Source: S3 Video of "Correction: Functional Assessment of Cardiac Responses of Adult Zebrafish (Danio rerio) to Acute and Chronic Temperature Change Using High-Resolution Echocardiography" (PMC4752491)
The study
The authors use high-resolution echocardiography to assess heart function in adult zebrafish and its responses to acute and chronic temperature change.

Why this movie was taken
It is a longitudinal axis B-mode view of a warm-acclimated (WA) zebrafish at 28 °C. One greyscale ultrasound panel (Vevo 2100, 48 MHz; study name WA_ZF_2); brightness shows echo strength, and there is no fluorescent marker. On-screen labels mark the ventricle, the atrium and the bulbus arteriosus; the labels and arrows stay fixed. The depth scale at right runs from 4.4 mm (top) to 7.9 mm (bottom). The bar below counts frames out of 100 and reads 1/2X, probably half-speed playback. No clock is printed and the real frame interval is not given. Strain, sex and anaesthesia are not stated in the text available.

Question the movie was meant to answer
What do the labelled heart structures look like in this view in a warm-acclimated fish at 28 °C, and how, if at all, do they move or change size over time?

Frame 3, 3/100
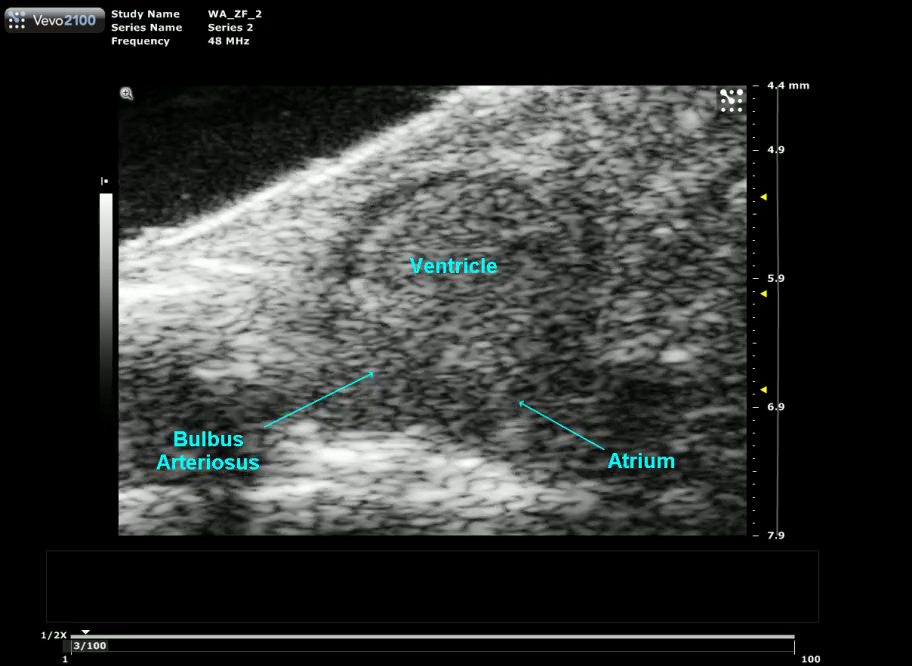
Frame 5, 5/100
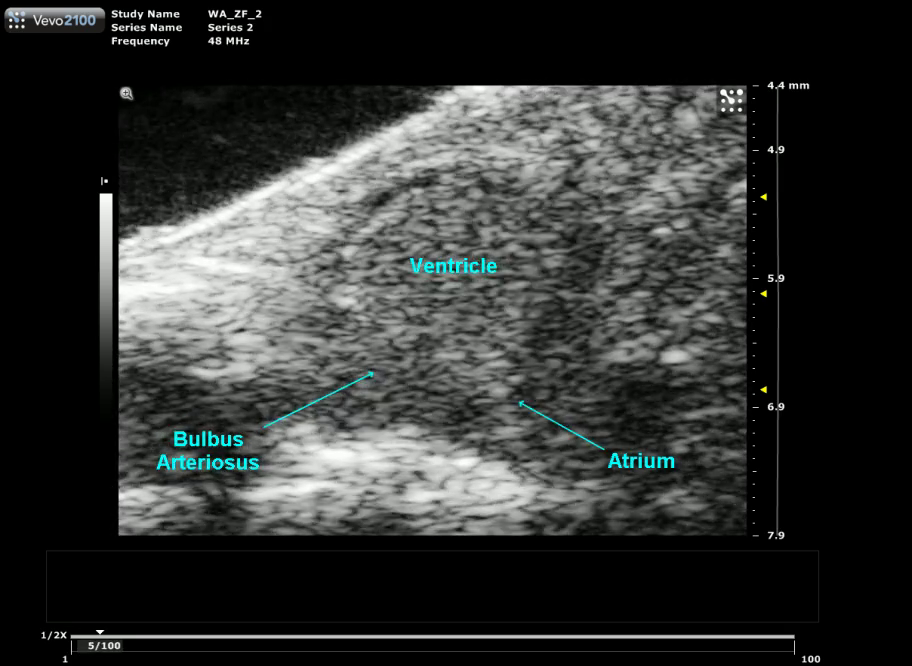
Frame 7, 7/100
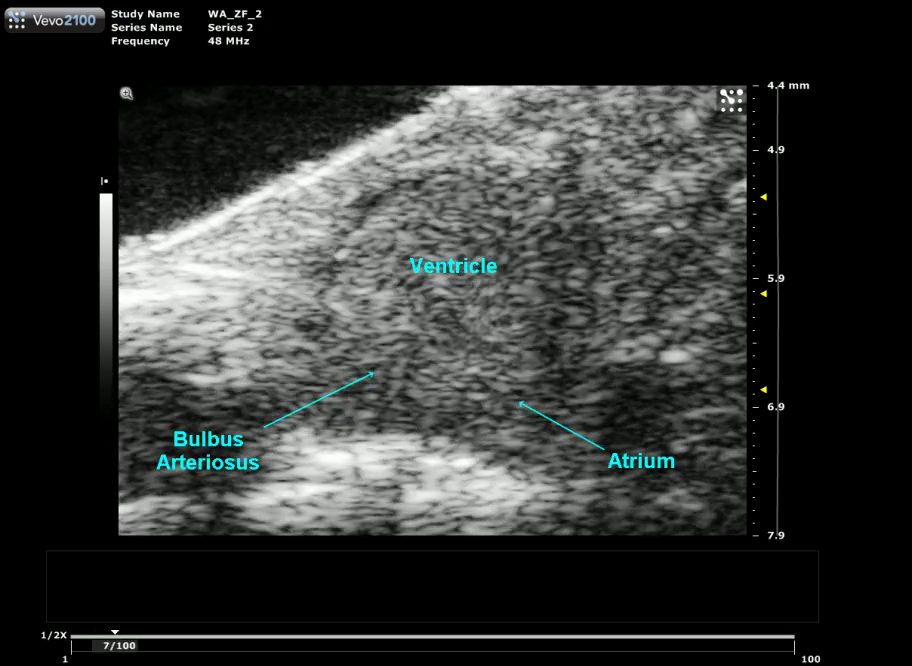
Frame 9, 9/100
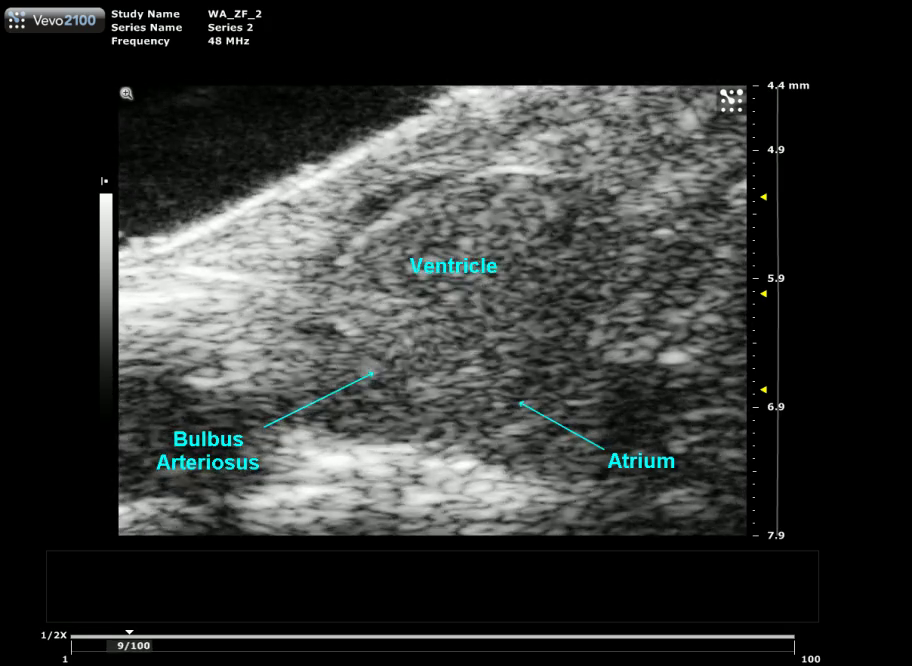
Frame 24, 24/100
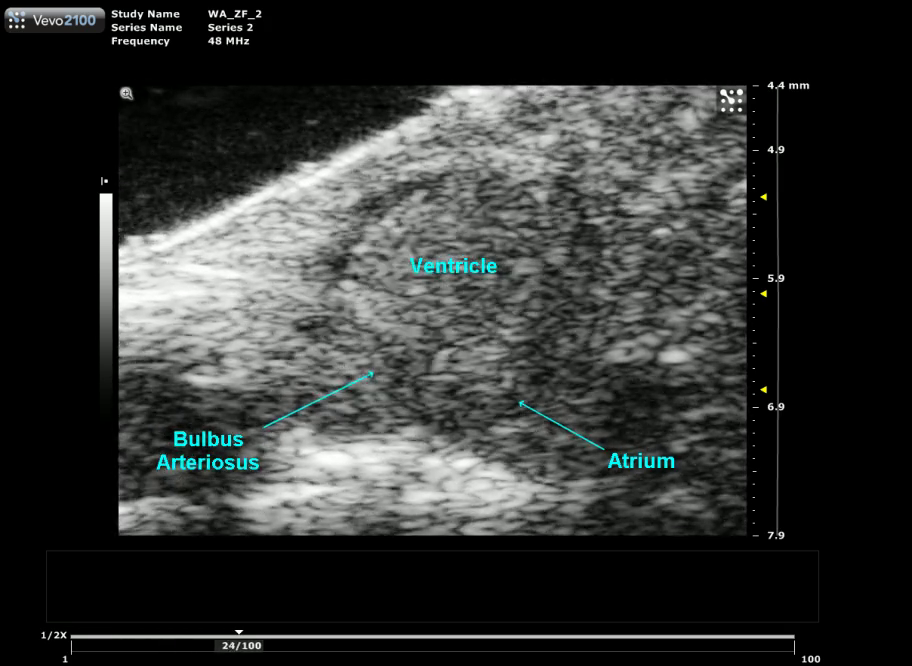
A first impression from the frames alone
Most outward wall motion comes before the signs attributed to atrial filling. Seen: the edge moves out mainly at 3-5 and 33-35, and gains little more by 7 and 38. The fine streaks at the atrial side of the base come later (7, 17, 27, 37, 47). Established: the notes cite work in which atrial contraction supplies most ventricular filling in adult zebrafish. If edge position followed volume, most filling here would precede the putative atrial inflow. Inference: early relaxation, elastic recoil or pericardial suction may draw blood in first. Otherwise the early motion is mainly untwisting or swinging, and atrial blood enters the trabecular spaces or enlarges the ventricle out of plane. Either reading bears on how far wall motion reports filling.

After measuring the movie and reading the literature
Fish heart wall swings out before inflow streaks
In all nine scorable heartbeats of one zebrafish ultrasound clip, the side wall of the ventricle had made most of its outward movement (70-96%) before a one-frame streak pattern, probably blood pushed in by the atrium, appeared; the clip cannot show how much blood had entered by then.

The timing the reader described is there, in one fish. The ventricle beats every 10.2 frames, and a separate 7.8-frame rhythm, probably breathing, moves the skin and left body wall. The supplied kymograph sampled that second rhythm, but its map is weak over the ventricle, so the flank motion is cardiac.

In 9 of 9 scorable beats a fine-texture event appears just above the ventricular base 4.1-5.8 frames after end-systole. One frame earlier the flank has completed at least 0.85 of its outward excursion in 8 of 9 beats, and 0.70 in the other. Folded over beats, texture is 0.44 at phase five against 0.21-0.25 at phases zero to four; body texture is flat, and 0 of 91 circular shifts reach it. Two events, frames 27 and 57, only just pass threshold, and frames 9, 30 and 91 pass at later phases, so the texture is not exclusive to one moment. The box was chosen from the streak map. The same texture on the outflow side during inward motion suggests that it marks fast blood, but valve motion is not excluded.

What cannot be tested here is cause: there is no Doppler, ECG or volume. The inference that most filling precedes atrial inflow does not follow, because the flank is one edge and slow early inflow might leave no texture. Nor is it refuted.

The base gave mixed evidence. It lags the flank in 5 of 5 beats where it could be followed (mean 0.64 against 0.91 done by phase four), but 4 of 9 beats could not be used. Block matching had suggested that most base descent comes late; its late scores are no better than random frame pairs, and the tracker contradicts it. I therefore keep only a suggested lag.

The source paper's text already supplies the physiology: at 28 °C an early wave of about 140 ms at 52 mm/s, then an atrial wave of 59 ms at 213 mm/s, with atrial contraction supplying most filling. At its mean heart rate a frame would be about 36 ms, matching the four-frame flank stroke and the one-frame event. None of its figure images or supplements could be opened. The nearest work, PMC5278526, reports early and atrial waves at the annulus in adult zebrafish.

What remains new is small: the paired timing of flank edge and streaks, and a possible base lag. Gated Doppler with biplane or 3D volume would decide its meaning.

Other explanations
1. Early flank motion carries MOST filling (recoil or suction dominant). For: flank timing, and the tracker putting most base descent before the streak (mean 0.64 in 5 beats). Against: the paper says atrial contraction supplies most filling. Not tested by volume. About 0.12.
2. Early flank motion is mainly shift, swing or untwisting. For: the block fit includes a leftward shift of 2-3 px per frame at phases 0-4. Against: divergence is positive at phases 1.5-4.5, but it is slightly negative at 0.5 (-0.008), and all fits are noisy; in-plane rotation is small and changes sign. Out-of-plane twist untestable. About 0.17; may coexist.
3. Streak timing misleads: slow early inflow may leave no texture (early minus end-systolic only +0.009). A very likely limitation, compatible with the best explanation: the streak does not date the start of inflow.
4. Streaks are valve or tissue motion, not blood. Not excluded. Body texture is flat. About 0.1.
5. Breathing artefact: not the source of the flank motion; separate rhythm and map.
6. Repeated or spliced frames: differences never near zero; skipped clock frames are few but can shift some beats by a frame or two.

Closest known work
Nearest: PMC5278526 (opened by passages): adult zebrafish E and A inflow, plus tissue Doppler at the atrioventricular annulus with separate early and atrial waves; annulus moves dorsally in diastole. Left as new: only the paired timing of flank edge against streak texture, and a possible base lag; passages read do not compare these.
PMC4701665 (opened, text): same study; E precedes A and A dominates; velocities, not wall position.
PMC4390243 (opened by passages): adult zebrafish E/A about 0.21 and six-segment speckle tracking; no early/late split of excursion in passages read.
PMC9635730 (opened by passages): early inflow read as suction in cherry salmon, only atrial inflow in masu salmon; other species.

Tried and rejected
Withdrawn after checking: the claim that about 60% of base descent is late (late block scores within the random-pair range; tracker says mean 0.64 early in 5 beats). Also withdrawn: 'streak ambiguous in two beats'; that came from a broader box and search, and the narrower box gives 9 of 9, two of them marginal. That box was placed using the phase-5 streak map, so its strength is partly selected.
Folding on the clock counter fitted worse than on file frames. The base tracker lost its target after about frame 66 and in frames 45-50. Whole-ventricle affine fits were noisy (median match 0.23-0.42). Base brightness gave no clean timing. No closed-area trace: right and lower borders are not visible enough.

